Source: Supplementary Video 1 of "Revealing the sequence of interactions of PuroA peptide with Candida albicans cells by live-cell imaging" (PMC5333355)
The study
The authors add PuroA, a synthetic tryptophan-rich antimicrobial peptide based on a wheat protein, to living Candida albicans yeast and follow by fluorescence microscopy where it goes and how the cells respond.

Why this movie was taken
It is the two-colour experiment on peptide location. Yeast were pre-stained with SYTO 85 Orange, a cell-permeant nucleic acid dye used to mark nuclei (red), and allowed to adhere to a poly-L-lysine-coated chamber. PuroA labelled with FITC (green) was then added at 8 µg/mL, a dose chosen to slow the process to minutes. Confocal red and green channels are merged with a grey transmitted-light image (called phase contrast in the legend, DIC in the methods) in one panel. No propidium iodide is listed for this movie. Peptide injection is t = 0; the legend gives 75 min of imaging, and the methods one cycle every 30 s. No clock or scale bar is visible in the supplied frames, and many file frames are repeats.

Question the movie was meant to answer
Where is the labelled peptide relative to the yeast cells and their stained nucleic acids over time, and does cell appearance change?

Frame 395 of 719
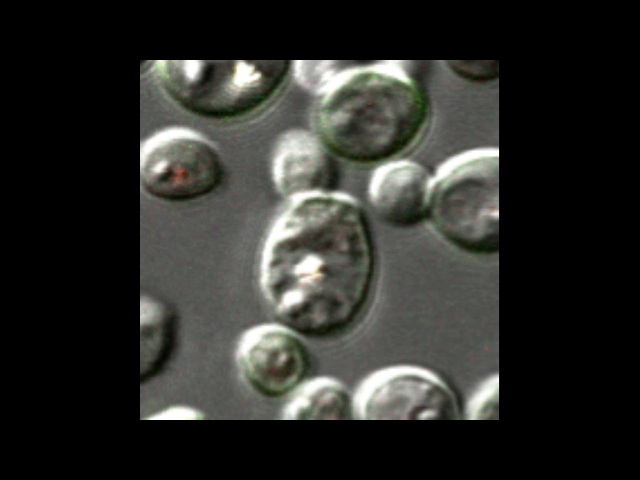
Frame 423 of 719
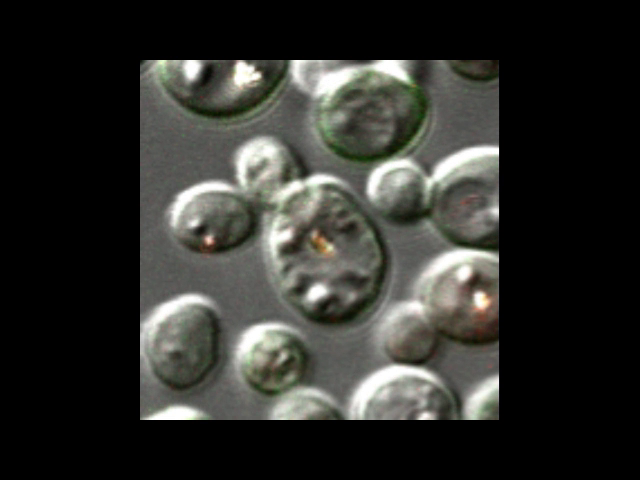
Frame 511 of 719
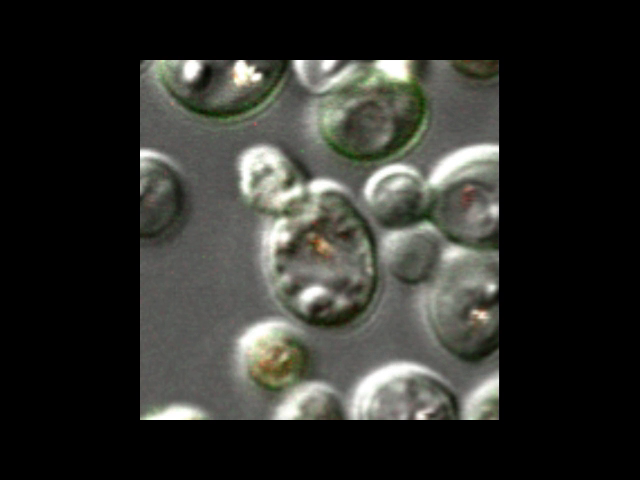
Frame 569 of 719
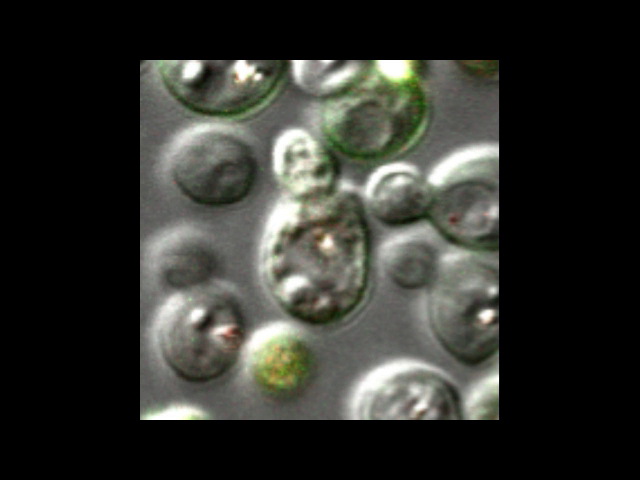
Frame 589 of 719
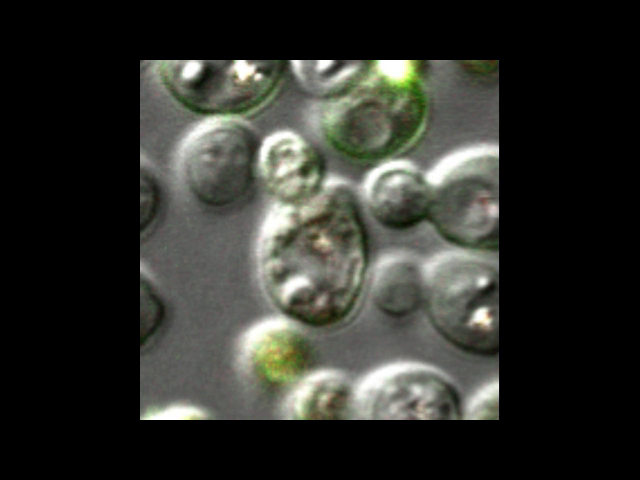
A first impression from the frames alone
Newly arrived yeast carry diffuse SYTO 85 that seems to fade once they are in the scanned field. Seen: a loose yeast at 353-374 has dye through its body, but little is visible in the yeast there at 394. The budded pair is hazy at 423-434 and nearly clear by 454-474, keeping a bright inclusion. Another budded arrival is hazy at 554 and mostly reduced to dye near an inclusion at 569. Long-resident cells show almost only granules. Inference: repeated scanning may bleach or relocate SYTO 85 from nucleic acids, leaving granular dye or autofluorescence. That could explain why resident yeast lack stained nuclei, the very reference this experiment needs. Focus, rolling and swapping of cells could explain part of the fading; the pair at 423-474 is the best case because it stays in view.

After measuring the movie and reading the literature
Some newly arrived yeast lose diffuse red stain
Three groups of yeast that drifted into view glowed red throughout and faded within about three to ten minutes of imaging while small red dots elsewhere persisted, most simply because repeated laser scans bleach the dye, although that cause was not tested.

The deciding tests for cause (an unscanned field, a laser-power series, a focus stack) do not exist for this movie. What follows is a confirmed fade with an inferred cause.

Yeast were pre-stained with SYTO 85, so whole-cell or nuclear red might be expected. Cells present from the first image show red almost only in small granules. The first reader noticed that some newcomers differ, and the pixels bear this out in three arrivals.

I removed the grey transmitted-light image by subtracting blue from red, and kept 73 distinct images, about one per minute. A loose cell is red throughout at 335 and falls from 50 to about 10 units by 403. A budded pair falls from 24 at 423 to about 7 by 511. A third arrival falls from 26 at 541 to 14 at 569. Only the budded pair stays in place. With its granule excluded it declines exponentially with a time constant of about 4 images, while residents in the same images stay flat or redden; its mother and bud decline alike. Display or lamp drift is therefore excluded. Focus is less likely but not excluded: sharpness drifts down by about a tenth, though the decay does not follow its fluctuations. The fades begin at about 33, 42 and 55 minutes, so the clock is arrival rather than peptide addition, and green does not rise. Scan-driven bleaching is the best explanation, at about 70%.

Three things count against the broader reading. At least one tracked newcomer, and left-hand cells later, were already dark when first seen, so the fade is not a property of all arrivals. Residents lack haze from the first image and show no early fall; they must have been scanned during set-up, or been poorly stained. And dye does not appear to relocate: resident granule red neither grows nor fades over some 60 images, which suggests autofluorescence or a protected pool.

The paper passages read do not mention bleaching. Fig 4A shows a small persistent red dot in the resident cell, and the text calls the matching green dot nuclear. A red dot far more light-stable than the diffuse stain is a questionable nuclear marker; this is a doubt, not a demonstration. Video 2, without SYTO, shows no such haze before propidium iodide enters.

Laser bleaching of SYTO dyes is known: SYTO 9 in bacteria has a half-life near one second under a 473 nm laser. This is a newly measured instance of a familiar technical effect, not new biology.

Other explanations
Focus or settling (12%): the pair sinks in blurred (413; sharpness 0.051 to 0.061 at 423) and rolls up to 443. For: sharpness drifts down about 10% later. Against: red above plateau falls to near zero while outline and sharpness barely change, and residuals do not follow sharpness. A sub-micron section shift is not excluded.
Dye efflux, or peptide displacement or quenching (8%): for, peptide is present; against, chamber and time are shared, the fade starts at arrival and green does not increase. Loss triggered by settling or attachment remains possible.
Cell swapping: cannot explain the stationary pair; could affect the loose cell.
Autofluorescence or other red background bleaching rather than SYTO (6%): Video 2 has no such haze, with the scaling caveat.
Dye moving into granules (3%): no granule gain.
Display or lamp drift (under 2% before 599): residents do not fall.

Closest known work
Nearest: PMC6571086 (passages opened): SYTO 9 in stained live bacteria bleaches under a 473 nm laser with half-life 1244 +/- 97 ms. Same: cell-permeant SYTO dye lost under laser light. Differs: other dye, bulk bacteria, continuous exposure. Left as new: only that it is seen, as a newcomer-versus-resident contrast, with SYTO 85 in C. albicans in this published movie.
PMC7871415 (opened): bleaching in time-lapse is routine and exponential fits are a standard correction.
PMC3599614 (opened): SYTO 13 is toxic in repeated neuron imaging; no bleaching result in the passages read.
PMC6482146, PMC12284284, PMC7494787, PMC6474257 (searched for 'bleach' only): no SYTO bleaching measurement found.
PMC5333355 (source): the only SYTO 85 antimicrobial-peptide imaging paper returned.

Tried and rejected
Raw red-channel views are dominated by DIC, so R minus B was used. Re-encodes of the same image give the same values within 1 unit and were merged to 73 images. A first background patch lay on a cell edge and was replaced. Early bleaching of residents was looked for and not found; their red stays flat or rises. Relocation into granules was tested and not found. The focus test was added on review: the metric detects the blurred arrival and synthetic blur, and it shows a small decline that keeps focus alive as a minor rival. Its registration (shifts mostly under 1 pixel, 2.4 at most) covers neighbouring cells too, so it does not prove that the pair itself never rolls. Arrivals after 599 were dropped for rescaling.

